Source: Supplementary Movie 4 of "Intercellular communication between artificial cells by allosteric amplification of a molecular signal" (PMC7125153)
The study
The authors build populations of giant unilamellar lipid vesicles (GUVs; no living cells) from phospholipids and cholesterol. "Sender" vesicles make the small molecule AMP; "Receiver" vesicles hold glycogen, NAD+ and three enzymes (glycogen phosphorylase b, phosphoglucomutase, glucose-6-phosphate dehydrogenase), a cascade designed to respond to AMP, with NADH as its output.

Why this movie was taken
It tests Receivers alone, without Senders, with 5 mM AMP and 1 mM Na2HPO4 (phosphate, a substrate of the first enzyme) supplied directly. The pore protein alpha-haemolysin is used in these experiments to let small molecules cross the membranes. Red is a rhodamine-labelled lipid marking Receiver membranes; cyan is NADH fluorescence (two-photon excitation). Single-panel time-lapse confocal overlay, 27 frames. Vesicles are imaged after settling in the chamber. The methods give one image every 20–40 min in general; the exact interval for this movie is not stated and no clock is printed. Scale bar 50 µm.

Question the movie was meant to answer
Does the NADH signal in Receiver vesicles change after AMP and phosphate are added, and if so when, where, and how alike are individual vesicles?

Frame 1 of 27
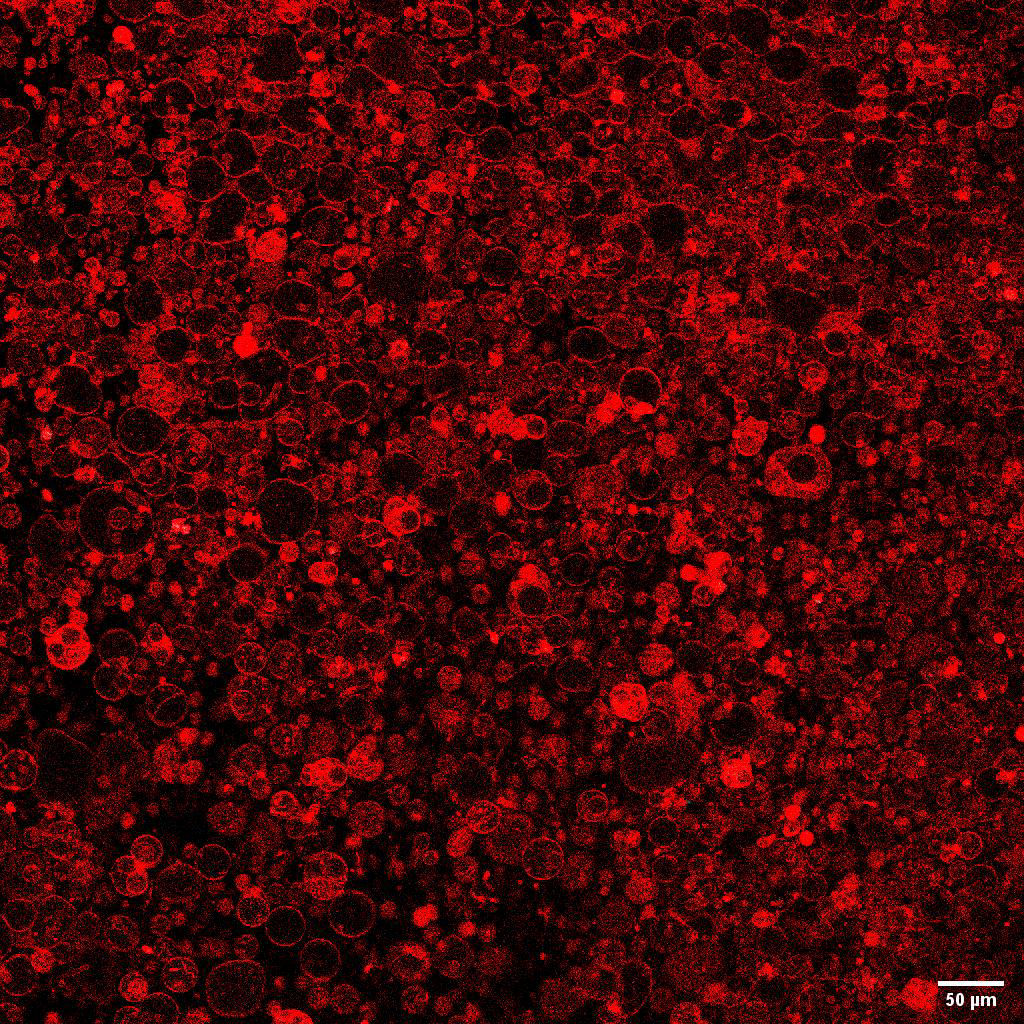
The Receivers are lipid vesicles that each carry a short piece of muscle-type sugar metabolism, and at this first time point they hold no clearly detectable NADH. Glycogen phosphorylase b is nearly inactive until AMP binds its allosteric site. Once activated, it uses phosphate to split glucose-1-phosphate from glycogen, phosphoglucomutase converts this to glucose-6-phosphate, and glucose-6-phosphate dehydrogenase oxidises that while reducing NAD+ to NADH. α-Haemolysin pores are known to pass molecules up to a few kilodaltons, so AMP and phosphate should enter while enzymes and glycogen stay inside. NADH is small enough to leave by the same route, so the signal reports production minus loss.

Supplying AMP directly tests whether the Receivers can respond without Senders. Here the rhodamine-lipid outlines intact membranes, but most larger lumens are dark, with only scattered speckle near the noise level, so the cascade has made little product so far. The population is uneven: vesicles range from a few micrometres to over 50 µm, some enclose smaller vesicles, and brighter bodies are probably multilamellar or aggregated lipid. Such differences, along with unequal enzyme loading and pore number, could make individual responses differ, since an inner compartment needs its own pores to receive AMP.

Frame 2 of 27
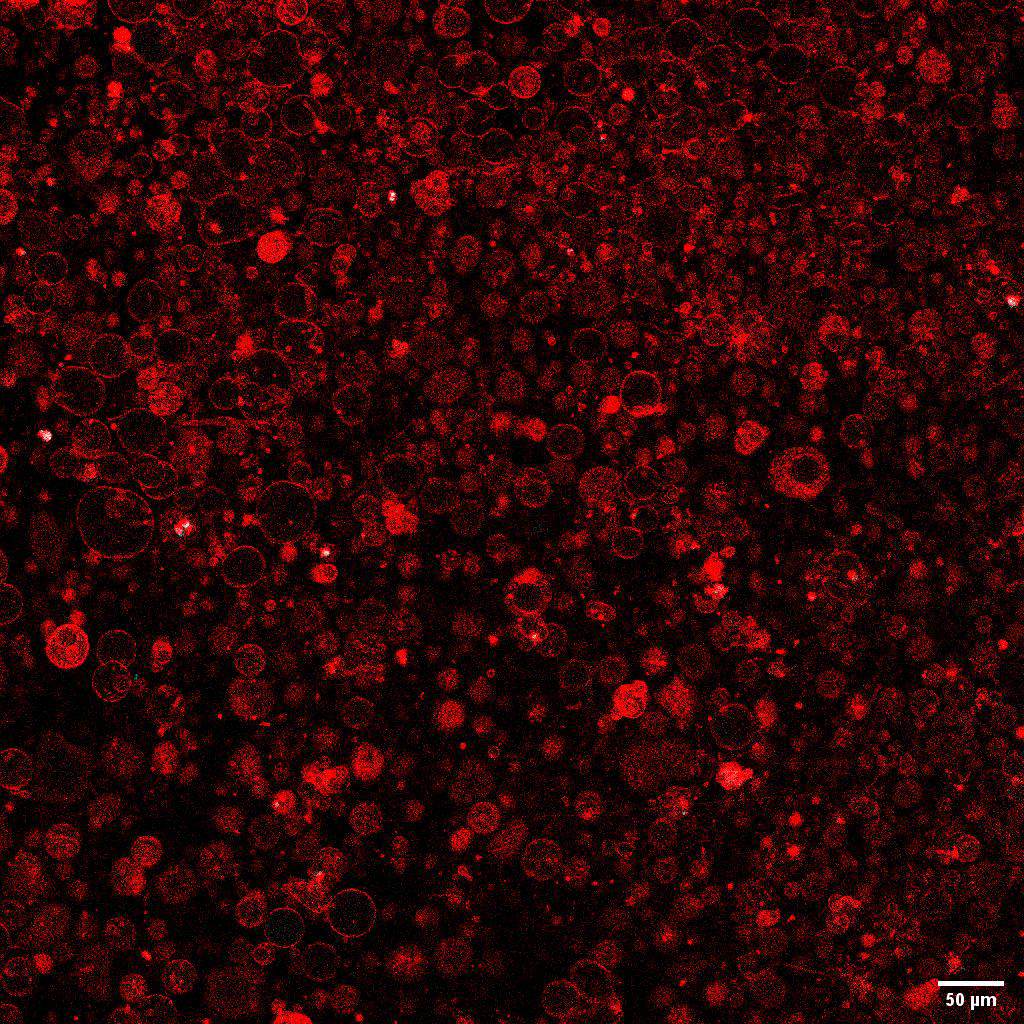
The Receivers still show no population-wide NADH response, though a first hint may be appearing. In the lower-left part of the field, one vesicle's lumen now carries a very faint, even NADH-channel haze inside an intact rim, while most neighbouring lumens stay dark. NADH is soluble, so it should fill a lumen in this way, but this signal is close to noise and needs to persist before it counts as production. If it is real, that vesicle probably has a favourable mix of enzymes, glycogen, NAD+ and pores.

The compact spots that are bright in both channels are more likely dense lipid or protein aggregates, since several were already faintly present and they do not fill a lumen.

The Receivers have also shifted and probably settled further: some large ones keep their places while many others are replaced by smaller profiles. Rhodamine-lipid is dimmer overall, which a change of focal plane or bleaching could explain without membrane loss.

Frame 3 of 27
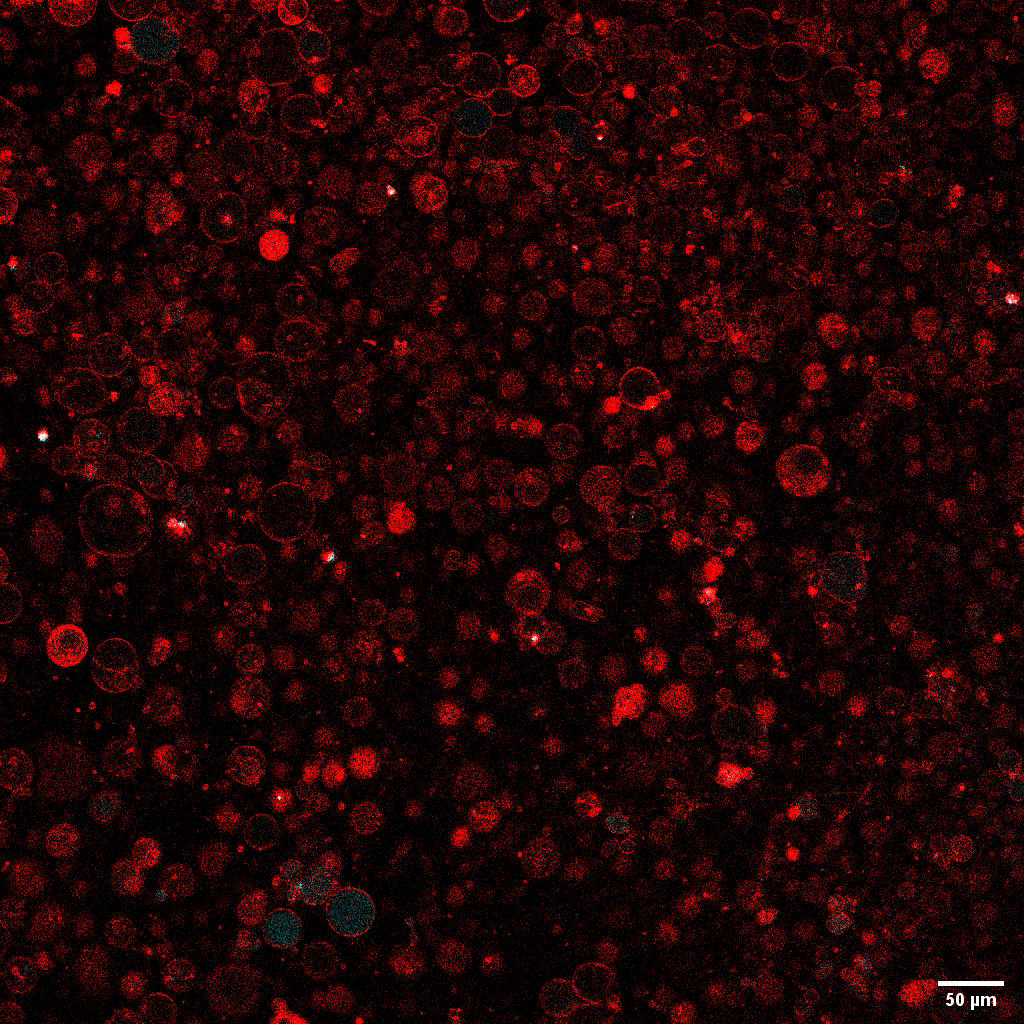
A minority of Receivers have now clearly begun to accumulate NADH, so the cascade is running in them from AMP-activated glycogen phosphorylase through to the dehydrogenase. The lower-left vesicle with the faint haze has brightened, which supports reading that haze as early production. Its larger neighbour, almost dark one frame ago, is now about as bright. Several lumens near the top of the field have also switched on, with a weaker signal in one on the right.

The signal fills these lumens evenly and stops at the rhodamine-lipid rim, as expected for a soluble product made inside. Any NADH that escapes would be diluted outside. The lower-left pair was already in focus, so refocusing cannot easily explain their gain.

Most Receivers remain dark, including some of the largest, so size alone does not set the timing. Unequal pore insertion, which controls AMP and phosphate entry, or unequal enzyme loading probably does; this movie cannot yet separate them.

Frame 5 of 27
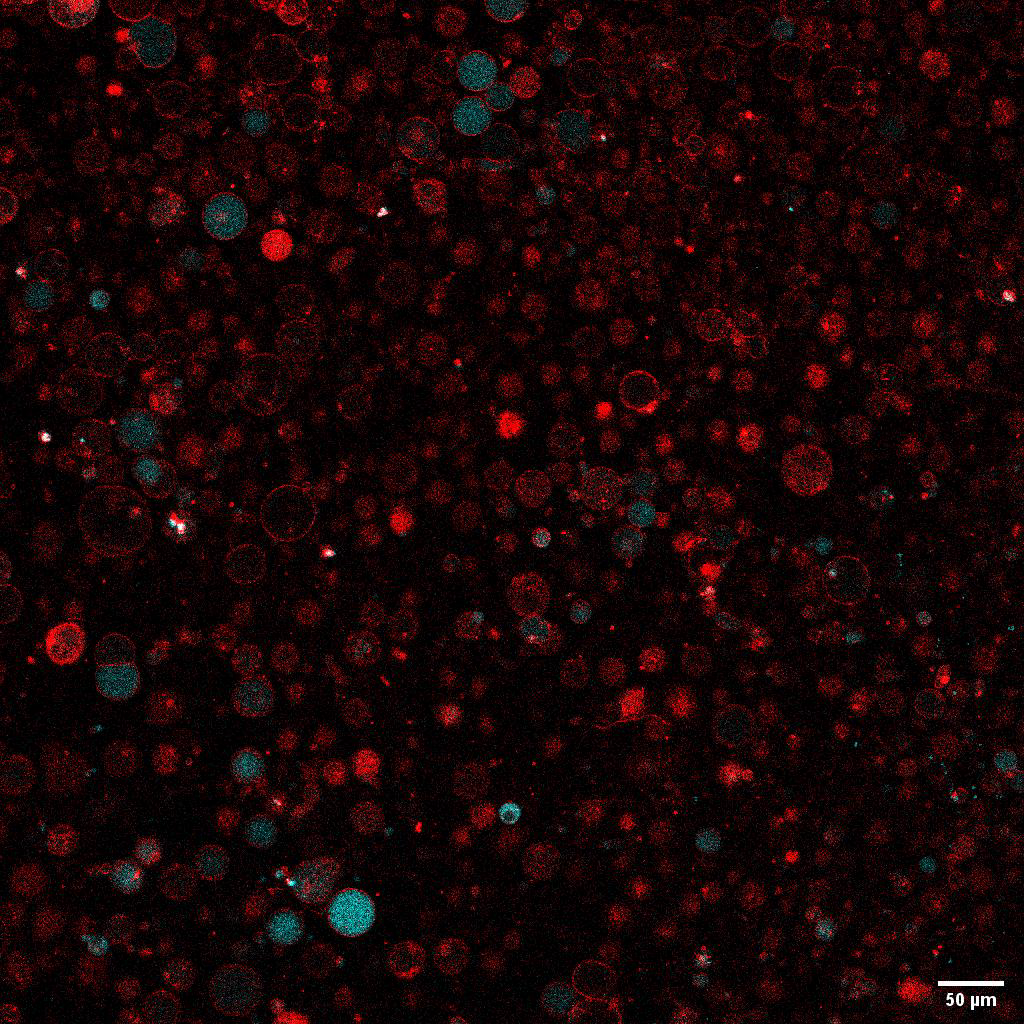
The cascade is spreading to more Receivers while those already running pull apart in output. Many lumens that were dark are now filled with NADH, including a large vesicle in the upper left and several near the centre, yet most Receivers, including the biggest, still lack clear signal. The large lower-left vesicle has kept brightening and is now the brightest lumen in view, well past the smaller neighbour that showed haze first. An early start therefore does not predict the fastest accumulation, probably because AMP and phosphate entry affects the delay while enzyme, glycogen and NAD+ loading, and NADH leakage, also set the rate.

Joined compartments show this most sharply: on the left, one side of a divided vesicle has filled with NADH while the other stays dim across their shared membrane. Touching compartments thus act as separate reactors, and NADH is not equalising between them on this timescale, perhaps because that membrane has few open pores.

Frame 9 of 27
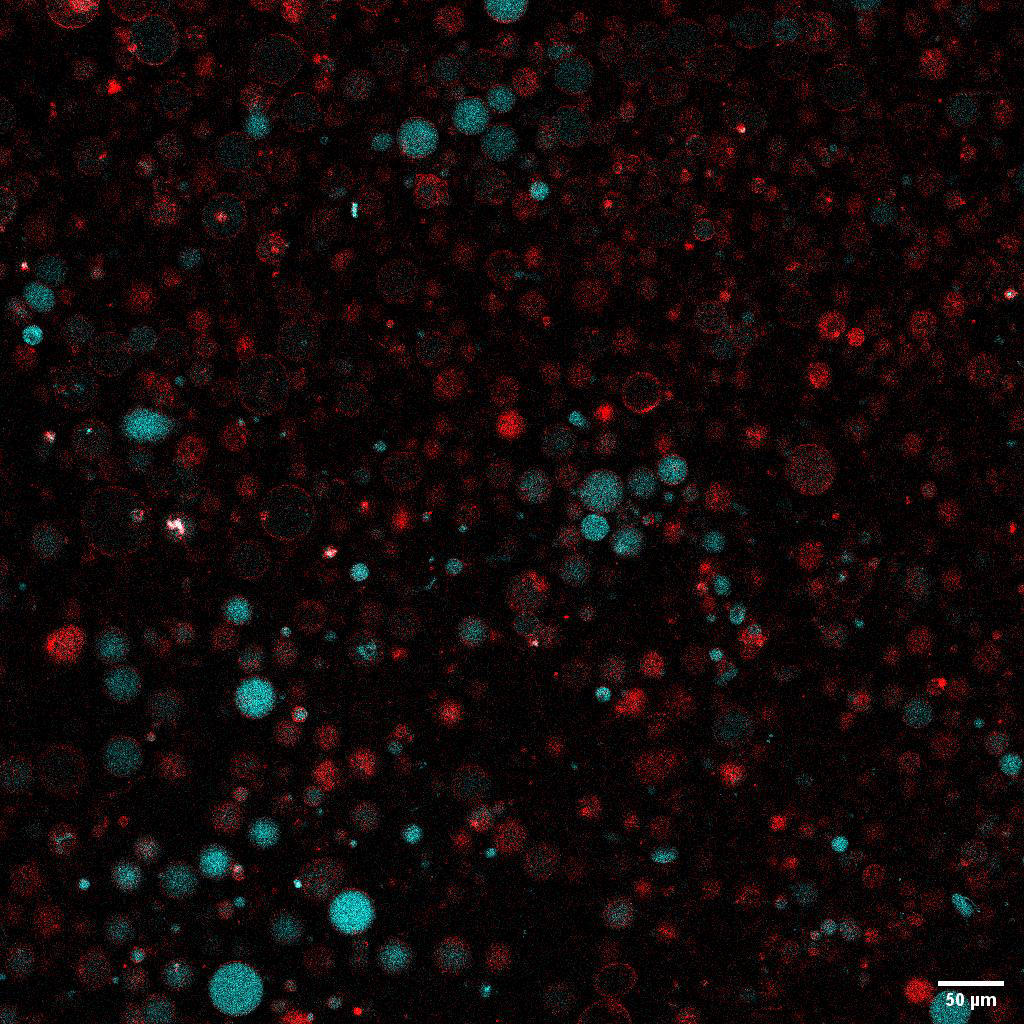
The Receivers have moved from scattered starts to a broad but still unequal response, and a few now lose NADH faster than they make it. Near the bottom left, two large lumens that were only hazy filled steeply, gaining about six- to eightfold in four frames. The early leader rose by about a third and stopped gaining from frame 7. Many central vesicles also switched on, so a delay followed by fast accumulation is common, probably reflecting slow AMP and phosphate entry through pores.

The large upper-left vesicle did the opposite: its NADH fell at every step, to less than half its peak, inside a rim that stayed sharp and the same size. The leader's smaller neighbour also faded. Other lumens brightened in the same scans, so general bleaching cannot explain these losses; NADH leakage outpacing a slowing cascade is the likeliest cause.

In the divided pair, the first compartment is nearly level while the second has begun to fill, reaching about two-thirds of its partner's signal. The earlier contrast was thus partly a delay. The second could be filling through its own cascade, and nothing here shows NADH crossing between them. Several of the largest vesicles remain nearly dark.

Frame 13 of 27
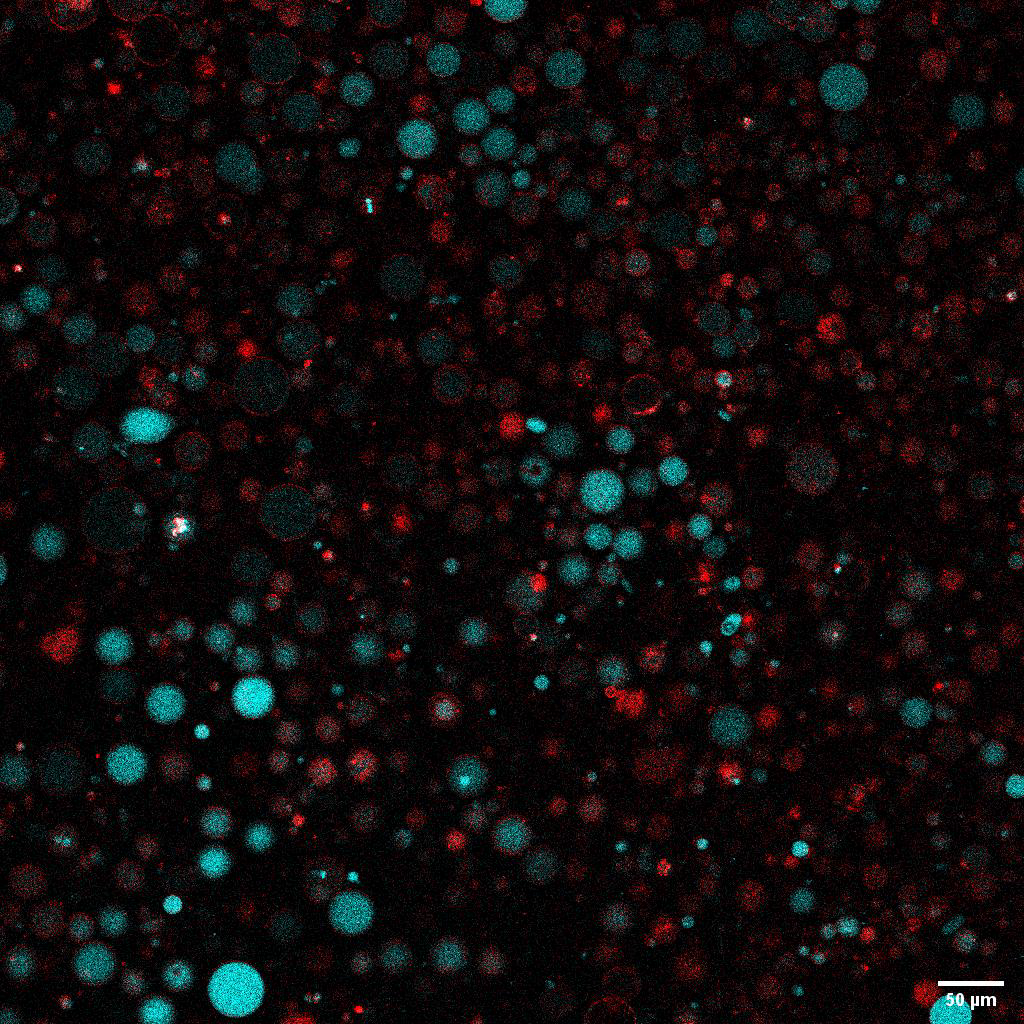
The Receivers are still recruiting late responders while some early ones run down, so the population is out of step. A large vesicle at upper right, nearly dark before, filled steeply inside a sharp rim and is still gaining, and two left-side lumens rose three- to sixfold without levelling off. Several of the biggest vesicles now hold a weak, even NADH haze, which makes slow accumulation likelier than a complete lack of activity.

The early lower-left leader has faded steadily, by about a third, and has been overtaken by the two large lumens that filled later. Neighbours in the same scan brightened meanwhile, so general bleaching cannot explain the loss; NADH probably leaks out as glycogen, NAD+ or enzyme activity runs short.

The divided pair shows this mismatch side by side. The compartment that filled first has lost about half its signal, while its late partner has more than doubled and is now far brighter. Touching compartments moving in opposite directions argue against fast NADH exchange between them and for independent reactors.

Nested bodies also differ: near the centre, a filled lumen surrounds a dark core carrying rhodamine-lipid, probably an inner vesicle or lipid clump that excludes NADH, while a lower vesicle contains a brighter inner body. The bright body could be an overlying vesicle.

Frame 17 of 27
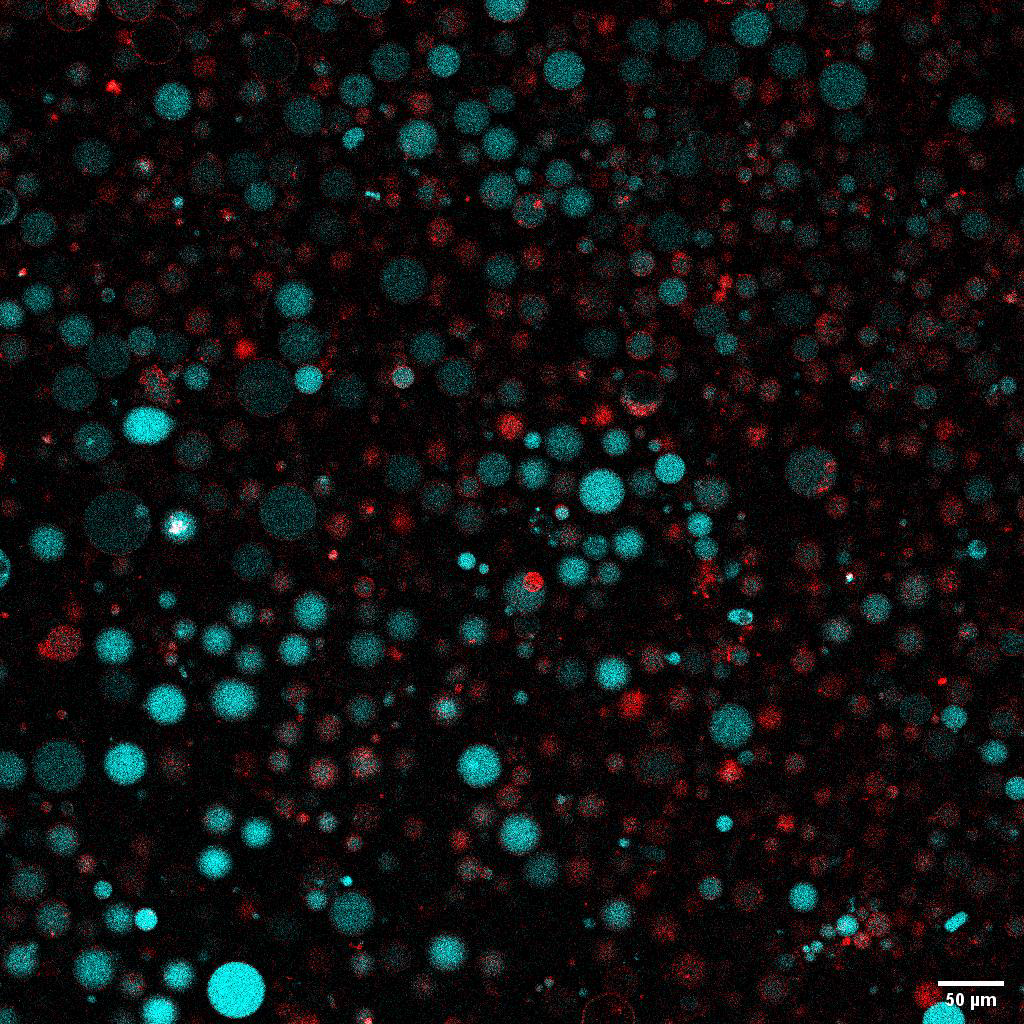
The Receivers are still switching on individually and late, while the big, slow ones creep upward and several early ones run down. One vesicle near the top left was nearly dark inside a clear rim, then tripled its NADH in one step and doubled it again within three frames, so a long delay followed by fast accumulation persists even though all were given AMP together. Two neighbouring lumens in the lower left also rose sharply, mostly in the last step, although their profiles widened as well, so movement into the focal plane adds to that gain. Several of the largest vesicles, including one at the left edge, gained only a modest, even haze, perhaps because pore entry and enzyme content are small relative to their volume.

The large upper-right vesicle reached its highest level at frame 14, then lost about a third of its NADH in a single step and held there. Its rim stayed sharp and the same size, and most neighbours did not dim, so this looks like a brief partial release rather than slow leakage. In other giant vesicles, a swollen membrane can open for about a second, release part of its solute and reseal (PMC4197780); that is a guess here.

The vesicle with a brighter inner body became almost uniformly bright as its lumen filled, so the contrast may have been a delay between compartments, although an overlying vesicle could have moved. The early lower-left leader kept fading gradually. A very bright lower-left lumen looks dimmer in the last step, but it shifted and its edge blurred, so a change of focus explains that better than NADH loss.

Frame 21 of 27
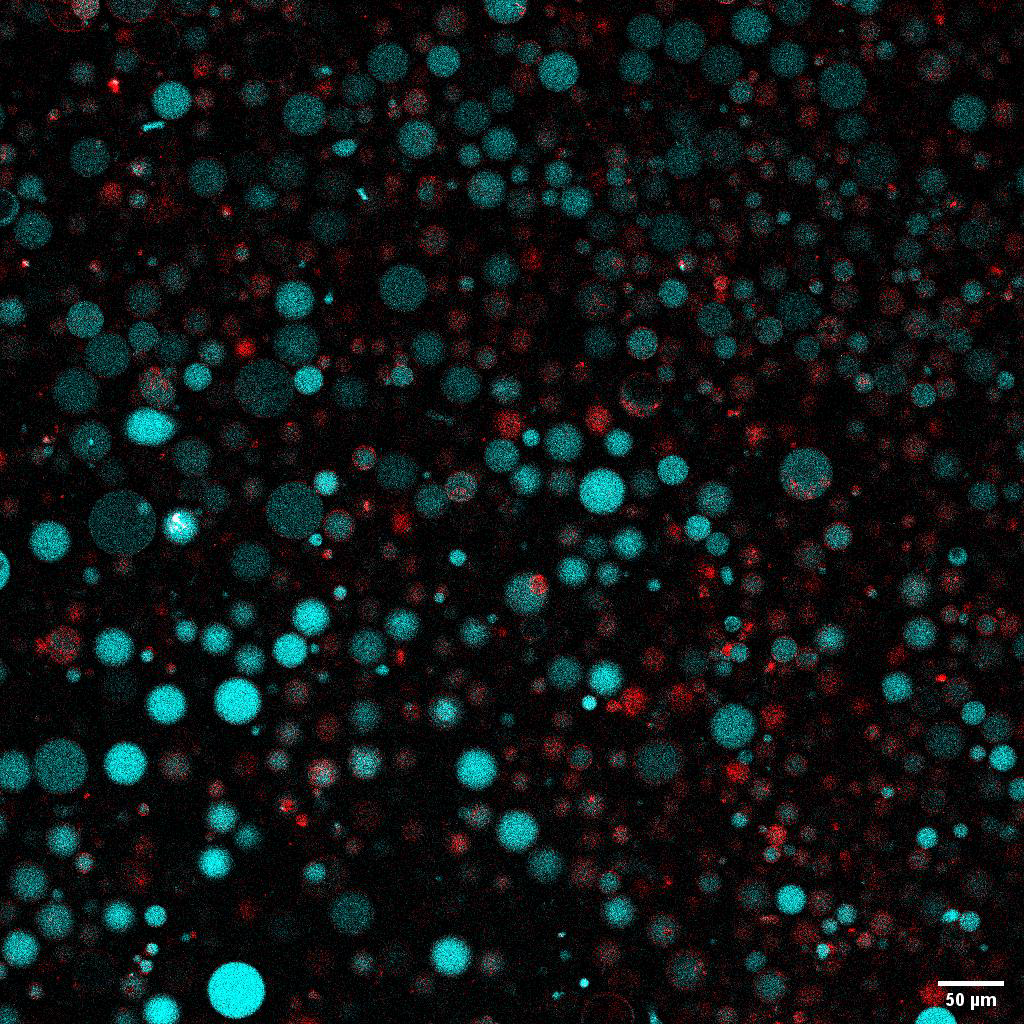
The Receivers are now changing mainly by slow NADH accumulation, as more of the weak vesicles catch up. Several medium-sized lumens along the top and upper left have gained an even signal, and some of the biggest have become clearer too, including the one near the left edge, which is up by about half. This supports the view that they are slow rather than inactive. Faster gains are ending: the two lower-left neighbours that filled late rose by roughly another half, in smaller steps. The very bright lumen beside them regained its earlier brightness as its edge sharpened, so it had moved in and out of focus while keeping its NADH.

The large upper-right vesicle has lost only a little since its sudden drop, whereas the early lower-left leader keeps fading smoothly. Production and loss remain out of step across the population.

One lower-left Receiver brightened sharply as its edge came into focus, then vanished between two frames, leaving only a smaller, weaker profile close by and no emptied outline. Bursting would dilute its NADH, but drifting away is at least as likely because it had just moved. The space between vesicles stays dark, consistent with escaped NADH being diluted rather than building up outside.

